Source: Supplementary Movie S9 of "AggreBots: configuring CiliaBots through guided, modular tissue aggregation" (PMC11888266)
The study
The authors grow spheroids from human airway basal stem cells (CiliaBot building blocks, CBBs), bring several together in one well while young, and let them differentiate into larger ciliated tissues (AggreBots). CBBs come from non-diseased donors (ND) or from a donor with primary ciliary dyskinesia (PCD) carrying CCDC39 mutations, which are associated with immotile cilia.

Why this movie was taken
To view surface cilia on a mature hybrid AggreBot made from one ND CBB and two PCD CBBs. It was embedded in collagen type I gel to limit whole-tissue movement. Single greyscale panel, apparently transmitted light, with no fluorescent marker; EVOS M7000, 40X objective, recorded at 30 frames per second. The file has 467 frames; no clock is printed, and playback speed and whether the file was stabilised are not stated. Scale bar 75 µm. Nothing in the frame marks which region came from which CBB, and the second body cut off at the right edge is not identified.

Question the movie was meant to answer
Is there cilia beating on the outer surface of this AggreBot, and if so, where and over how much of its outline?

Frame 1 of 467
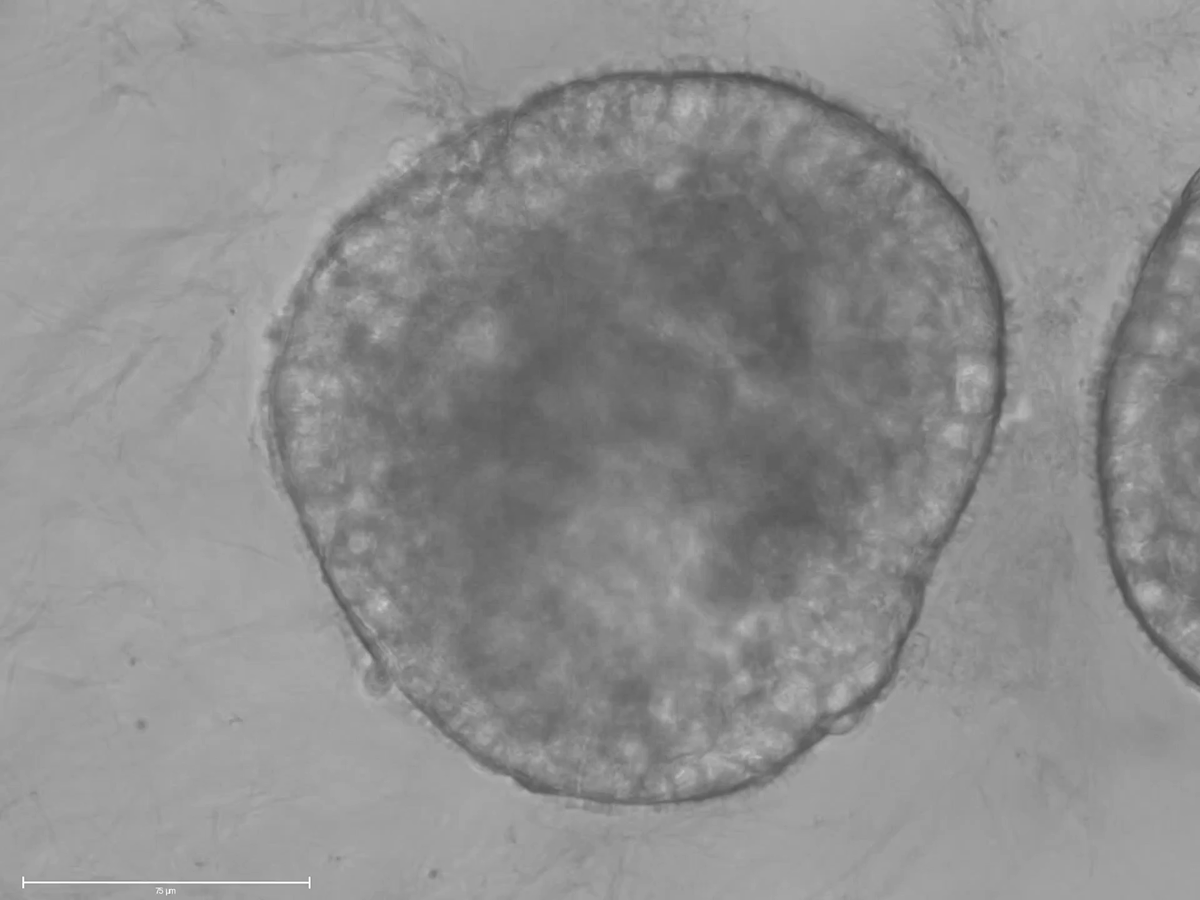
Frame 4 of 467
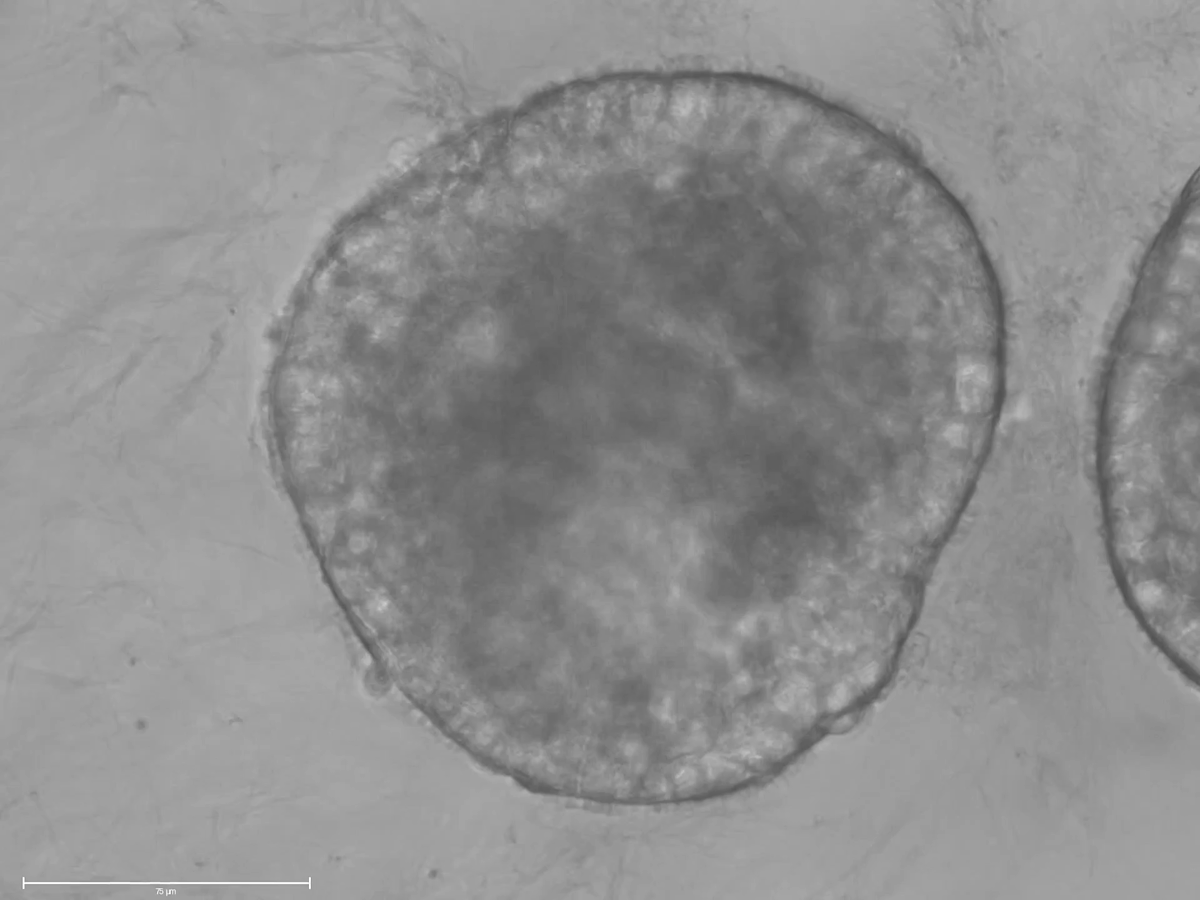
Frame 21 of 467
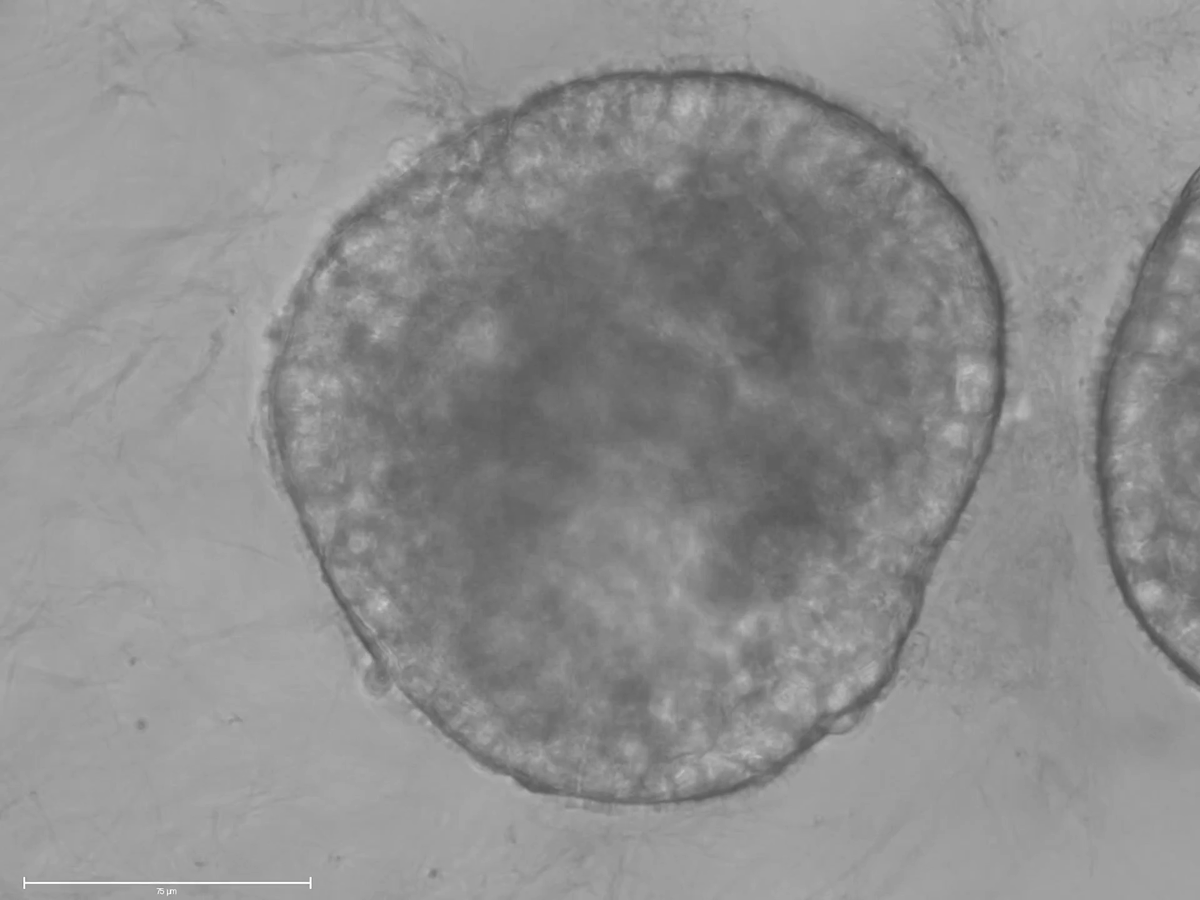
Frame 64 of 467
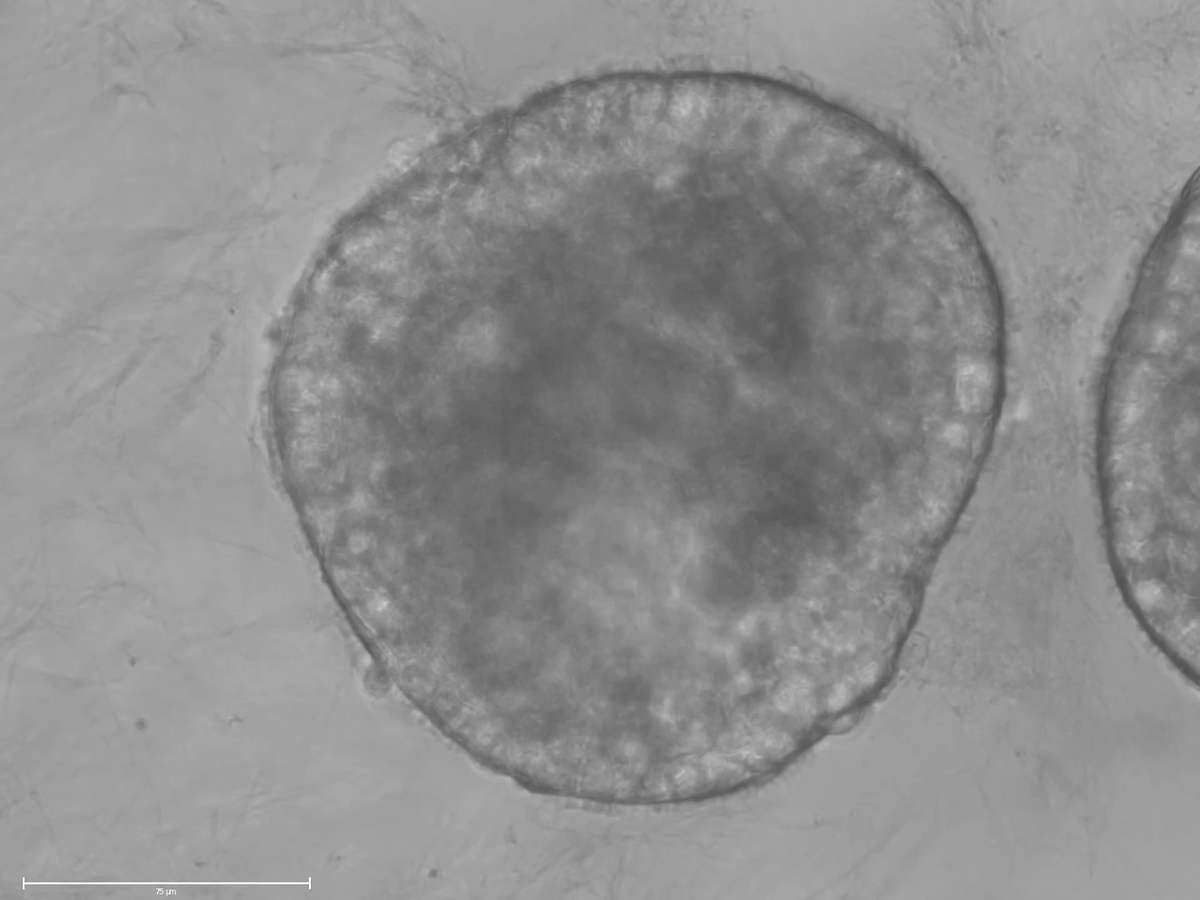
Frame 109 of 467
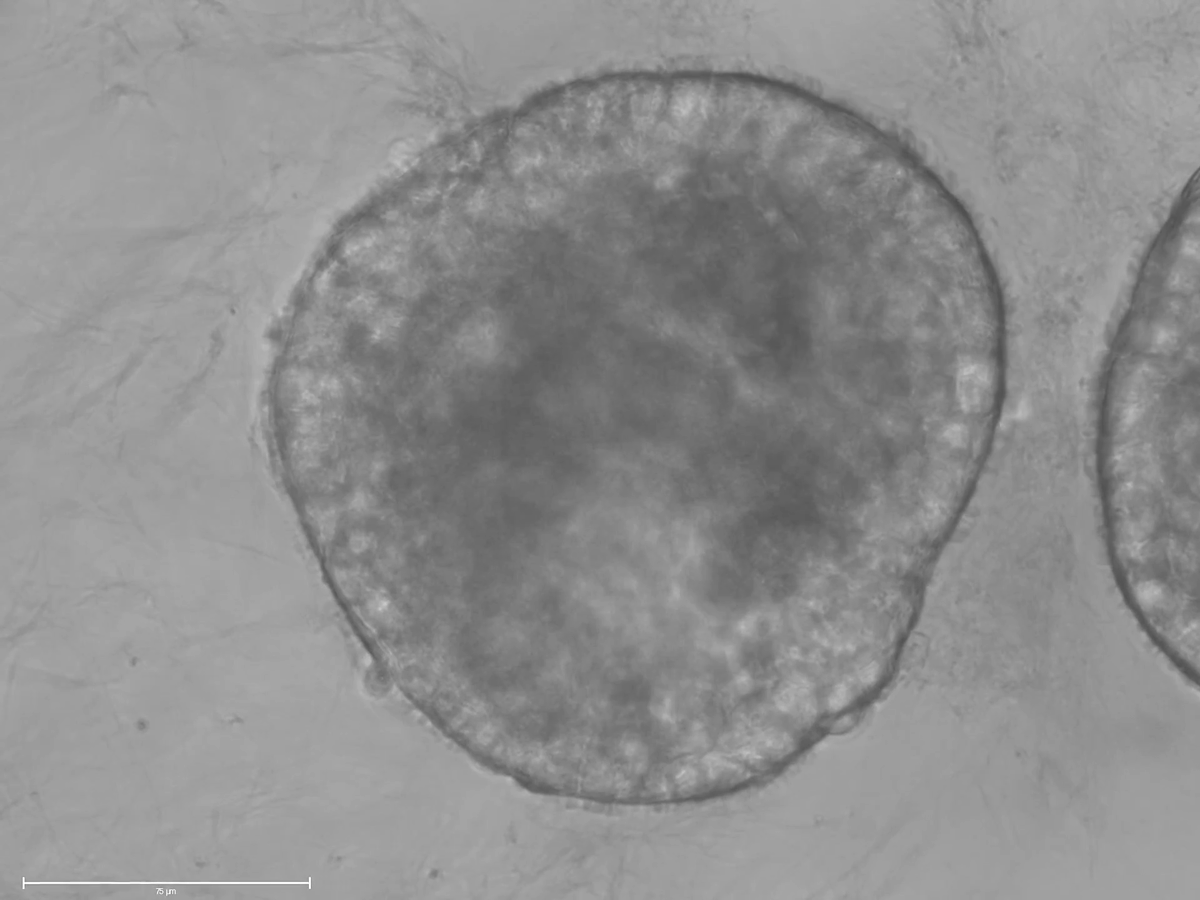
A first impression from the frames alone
Ciliary beating is confined to one contiguous territory with fixed ends, close to three tenths of the outline. Cilia beat in every interval along about 180 to 190 µm of rim, and both ends of the stretch stay in place for about 15.5 s at 30 frames per second. The rest of the rim shows no rhythmic motion. CCDC39 loss generally leaves cilia stiff or immotile, so one coherent ND patch among PCD cells would give this pattern. The inference is that the donor populations stayed together through fusion and differentiation and did not intermix. That would make motility a readout of where each building block ended up. Donor identity is unmarked, and only one optical section is seen.

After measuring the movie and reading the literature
Cilia beat on one third of hybrid tissue
In one tissue fused from one healthy and two cilia-disease spheroids, cilia beat along one fixed stretch covering about three tenths of the outline and were not seen beating elsewhere in the plane filmed, as the authors already show and measure.

What cannot be tested comes first: nothing in this movie marks donor identity, only one plane was filmed, and there is no embedded all-ND or all-PCD control.

The observation itself holds, in this one AggreBot. Beating cilia occupy one stretch from the crown, over the shoulder, down the flank facing the neighbouring body. It measures 181-184 um, 30.5-30.8% of a 595 um outline, in 3 of 3 movie thirds. Both ends stay within about 1.5 degrees in 15 of 15 windows, and the end-to-end arc is 187 um, 31.4%. The active rim beats mostly at 3.2-4.5 Hz; the quiet rim has 79-fold less power at 3-6.5 Hz and no comparable spectral peak. Quiet and active edges are about equally sharp, so focus is not the general cause. Added test oscillations of 0.2 grey levels would have been found, though motion lost to compression would not. "Contiguous" depends on the cut: 1, 2 or 4 segments at 2, 3 or 4 times background.

Two other embedded hybrids, 2 of 2, also show localised beating with a long quiet sector. Neither shows one unbroken stretch: S7 has 3-5 segments and S8 has 7-11. Measured as the span outside the longest quiet gap, the three bodies give 31-32, 50-54 and 64-70%, close to ND shares of 33, 50 and 67%. Summed active length at the strictest of these cuts falls short in all three (27.8, 37.9, 24.5%).

The best explanation is that the beating stretch is the ND block and most of the quiet rim PCD tissue. It is supported at the coarse scale by the spans, by dye-labelled ND-ND fusions that keep a boundary and by PCD-only bodies that do not move. The finer claim, that the two ends are donor borders and cells did not mix, is not shown. All-ND tissue has cilia on only about 75-80% of its outline, so a quiet place need not be PCD. Small fast CCDC39 movements are not excluded.

The finding is already the paper's own. Fig. 4F shows this very body with the same arc, Fig. 4G plots coverage for this composition (p = 0.19 against 33.3%), and the text says the domains match the blocks as aggregated, citing Movies S7-9. The published version repeats it. It reports ND beating near 7 Hz, faster than here, which I cannot explain.

Three interior patches on the beating side also oscillate at 3.5-3.7 Hz. They may be lumens or out-of-focus surface; this is untested.

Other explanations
1) Quiet rim is unciliated ND surface, or out of focus, or pressed by collagen. Edge sharpness does not support a focus cause for most of it (72% as sharp as lower-quartile active rim), though the upper left is blurred. Unciliated gaps are expected (Fig. 2D). As the cause of the whole 69% quiet arc: about 0.08; of part of it: likely. 2) Quiet rim has small, fast CCDC39 flicker (cilia described as stiff with reduced amplitude or flickering). Not excluded: 30 fps resolves only up to 15 Hz and compression loss is untested; compatible with the main reading. 3) Jitter, stabilisation or repeated frames: under 0.01, since the active band is local and separated from the quiet rim. 4) Flow from the beating neighbour moves passive cilia on the facing flank: the crown, away from the neighbour, also beats, and S7 and S8 show territories with no neighbour in view; about 0.03 for the stretch as a whole, not tested for the flank alone.

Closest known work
Nearest: PMC11888266 (opened), the source: same specimen, same type of measurement, same conclusion. Left as new: only that the ends hold over 15 windows and the frequency by sector, which are refinements. PMC12467051 (opened, keyword passages), published version: same claim from Fig. 4F-G and movies S7-S9; it also gives ND beat frequencies of 7.69 Hz (UniBots) and 7.14 Hz (two-block), faster than the 3.2-4.5 Hz here; I cannot explain the difference. PMC2650261 (opened, passages): DNAI1-mutant cells partly rescued by lentivirus form mosaics of beating and immotile cells; mixed culture, not fused blocks. PMC11274998 (opened, passages): CCDC39/CCDC40 cilia stiff, reduced amplitude or flickering; no fusion. PMC10394421 (opened, passages): video mapping of motile cilia coverage; method only. PMC5364668 (search abstract only): PCD and healthy nasal spheroids compared as two groups.

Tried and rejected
Repeated frames: none. Drift: at most 0.35 px. Stabilisation jitter: present, but not the source of the active band. Focus as the cause of the quiet arc: edge sharpness similar on both. Threshold dependence: extent and segment number change, the span of this tissue hardly does (30.6-32.4%). My earlier reading of a distinct 2.1-2.4 Hz quiet-rim peak: weakened, band-edge effect possible. S7's low-motion rim has some spectral peaks above those of this movie's quiet rim (95th percentile 0.71, maximum 1.24, many at 12.5-13.5 Hz), unexplained, so S7 is a less clean comparison. S6 as PCD-only rim control: too low in magnification. A random-mixing null gives about 3e-14 for a single arc (60 cells, 19 active), but it assumes cell number and no clonal patches, so I give it no weight. Three topic searches turned up no other ND-PCD airway fusion study.

